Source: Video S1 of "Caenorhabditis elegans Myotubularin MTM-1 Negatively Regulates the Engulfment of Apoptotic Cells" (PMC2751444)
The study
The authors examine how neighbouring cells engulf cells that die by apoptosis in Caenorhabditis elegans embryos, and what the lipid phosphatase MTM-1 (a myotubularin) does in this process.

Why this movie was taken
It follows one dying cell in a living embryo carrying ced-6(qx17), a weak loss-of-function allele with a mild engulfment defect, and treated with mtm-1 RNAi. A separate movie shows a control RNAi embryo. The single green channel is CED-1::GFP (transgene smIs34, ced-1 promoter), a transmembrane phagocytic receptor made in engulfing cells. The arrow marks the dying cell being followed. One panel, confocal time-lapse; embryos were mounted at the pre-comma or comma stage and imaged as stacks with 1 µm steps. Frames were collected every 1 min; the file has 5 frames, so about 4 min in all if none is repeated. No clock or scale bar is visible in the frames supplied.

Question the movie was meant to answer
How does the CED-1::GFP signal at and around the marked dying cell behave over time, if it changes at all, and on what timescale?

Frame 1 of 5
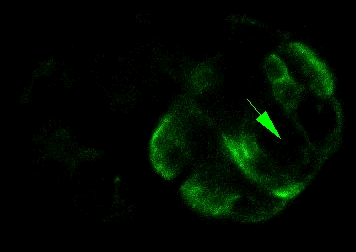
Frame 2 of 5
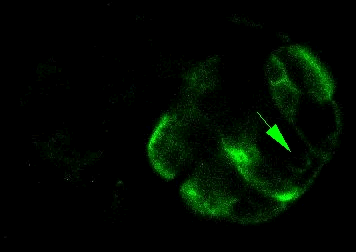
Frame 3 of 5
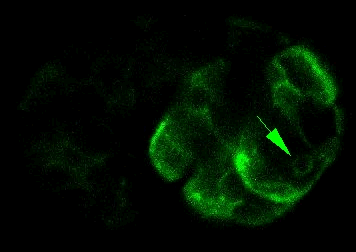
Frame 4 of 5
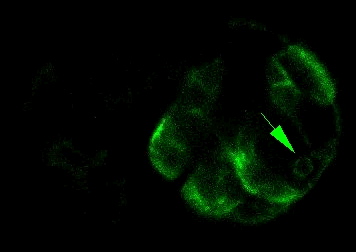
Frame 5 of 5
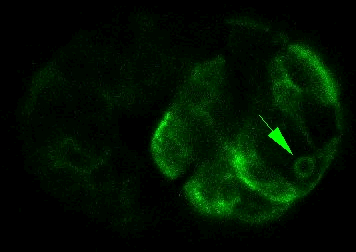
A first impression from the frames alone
The CED-1 coat grows from one outer side, reaches its final size early, then fills its interior-facing gap. Seen: a faint strip on the outer side (frame 1) becomes a broken arc (2), then a ring with a weak interior-facing stretch (3). That stretch strengthens over frames 4 and 5 without a visible change in ring diameter. Inference: a single neighbour wraps the corpse from outside inward. The last step could be arm tips meeting, or receptor arriving late on membrane that already surrounds the corpse. These differ mechanistically: in the second, membrane wrapping and receptor loading would be separate steps, and a CED-1 ring would overestimate the time needed to wrap. Established: CED-1 clusters on phagocyte membrane facing a corpse. Rapid wrapping with weak CED-6 function and mtm-1 RNAi fits MTM-1 restraining engulfment, but this is one corpse. Focus drift and the smoother last frame could add to the apparent filling.

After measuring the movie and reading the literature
A dying cell is wrapped from one side
In one dying cell of a worm embryo, the engulfment receptor CED-1 appears first on the outer side and becomes a full ring within about five minutes, with the interior-facing side filling in last, which fits ordinary wrapping by a neighbouring cell.

A neighbour that eats a dying cell pushes membrane around it, and CED-1 marks that membrane. The first reader saw the coat start on the outer side, reach final size early, then fill an interior-facing gap.

What the claim needs most cannot be tested here: there is no membrane marker, no z-stack and one corpse. Late filling at constant diameter repeats in 0 of 3 other movies opened. So the mechanism stays open.

The overall order does hold in this corpse. Frame 1 has only a faint strip that cannot be told from nearby membrane. Frame 2 has a definite outer and lower arc with almost no signal facing the interior. In frame 3 there is a ring whose interior-facing part is about 0.30 of the lower half; it is about 0.59 in frame 4 and 0.98 in frame 5. Radius is 8.25, 8.0 and 8.25 pixels. Noise and clipping do not reproduce the frame-3 gap. The change from frame 3 to frame 5 survives resampling, but the two single steps are weak, with 9% and 4.75% of resamples going against them. Late brightness is patchy: in frame 5 the weakest quarter is on the outer side, which was coated first.

Timing narrows the claim. The frames match Figure 4A vi-x, labelled 0, 1, 3, 4 and 5 min. The 2-minute frame is absent, just where arc becomes ring. The frame-2 arc is flatter than the ring, at 10.6-12.0 pixels over 36 fit settings. Final size was therefore reached unseen between 1 and 3 minutes.

The best explanation is a normal phagocytic cup closing opposite its start. Constant diameter does not argue against it, because a cup closing on a corpse of fixed size keeps that size. Focus or tilt is a real rival for the last step: the ring is about 2.5 µm across and sections are 1 µm apart. Late receptor loading is possible but unsupported. That a single neighbour does the wrapping is inference. Video S2 starts unevenly but changes shape, and Video S4's bright side reverses, so unevenness alone is weak evidence.

The paper reports this event as ring-formation time, 4.5 against 7.4 minutes, and Figure S2B shows arc, open C and ring round corpse C3. The nearest other paper opened, on RAB-35, follows CED-1 from first contact to nascent phagosome. What remains new is an angular measurement of one corpse, which says nothing new about MTM-1.

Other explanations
1) Focus change or corpse rotation/tilt as the main cause of the late filling, about 20%. For: only single sections are supplied from 1 µm-step stacks, the ring is about 2.5 µm across, S4's bright side reverses. Against: the open side stays in the same upper direction in frames 2, 3 and, mostly, 4, and in-plane shifts in frames 3-5 are 1 px or less, which does not exclude a z change. 
2) Receptor loading late onto membrane already round the corpse, about 6%. For: radius is constant while the gap fills, and the frame-3 gap is dim rather than empty. Against: a cup closing on a corpse of fixed size also has constant radius, so this does not discriminate; no membrane channel. 
3) Clipping, noise or the smoother last frame, about 4% as the whole cause. Against: the frame-3 gap lies outside the simulated range. For: the frame-4 value is at its edge and single steps are weak. 
Weights are judgements.

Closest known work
Nearest: PMC6107108 (RAB-35; passages opened). Same: CED-1ΔC::GFP time-lapse from enrichment at the contact between engulfing and dying cell, through pseudopod extension, to the nascent phagosome. Differs: other genotypes, and corpses such as C3. Left as new: only the per-angle measurement of one corpse in ced-6(qx17) with mtm-1 RNAi. 
PMC2751444 (source, opened): same movie, reported as ring-formation time. 
PMC8769646 (passages opened): CED-1::GFP and PH(hPLCγ)::mRFP are both used to follow pseudopods up to sealing; no delay between them in the passages read. 
PMC3260314 (passages opened): PIKI-1 and MTM-1 on extending pseudopods or cup, then nascent phagosome. 
PMC3656144 (passages opened): DYN-1/LST-4 crescents on germ-cell phagosomes; other molecules and tissue. 
PMC4682117 (abstract in search only): CED-1 enriched on neighbours' membrane facing one side of the dying cell's mother; an earlier step.

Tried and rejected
Automatic ring fits on frames 1 and 2 locked onto other dark holes; hand-placed centres were used there. The clipping/noise null was rejected for frame 3 but not cleanly for frame 4. Resampling with noise supports the frame 3 to 5 change but leaves the frame 3 to 4 step unproved (9%) and the 4 to 5 step marginal (4.75%). S4 was tried as a second gap-filling case and dropped: centres wander by several px and the bright side reverses. S2 angular profiles were not used because its outline is elongated with signal inside. The frame-to-figure match is visual, since figures are not in the sandbox.

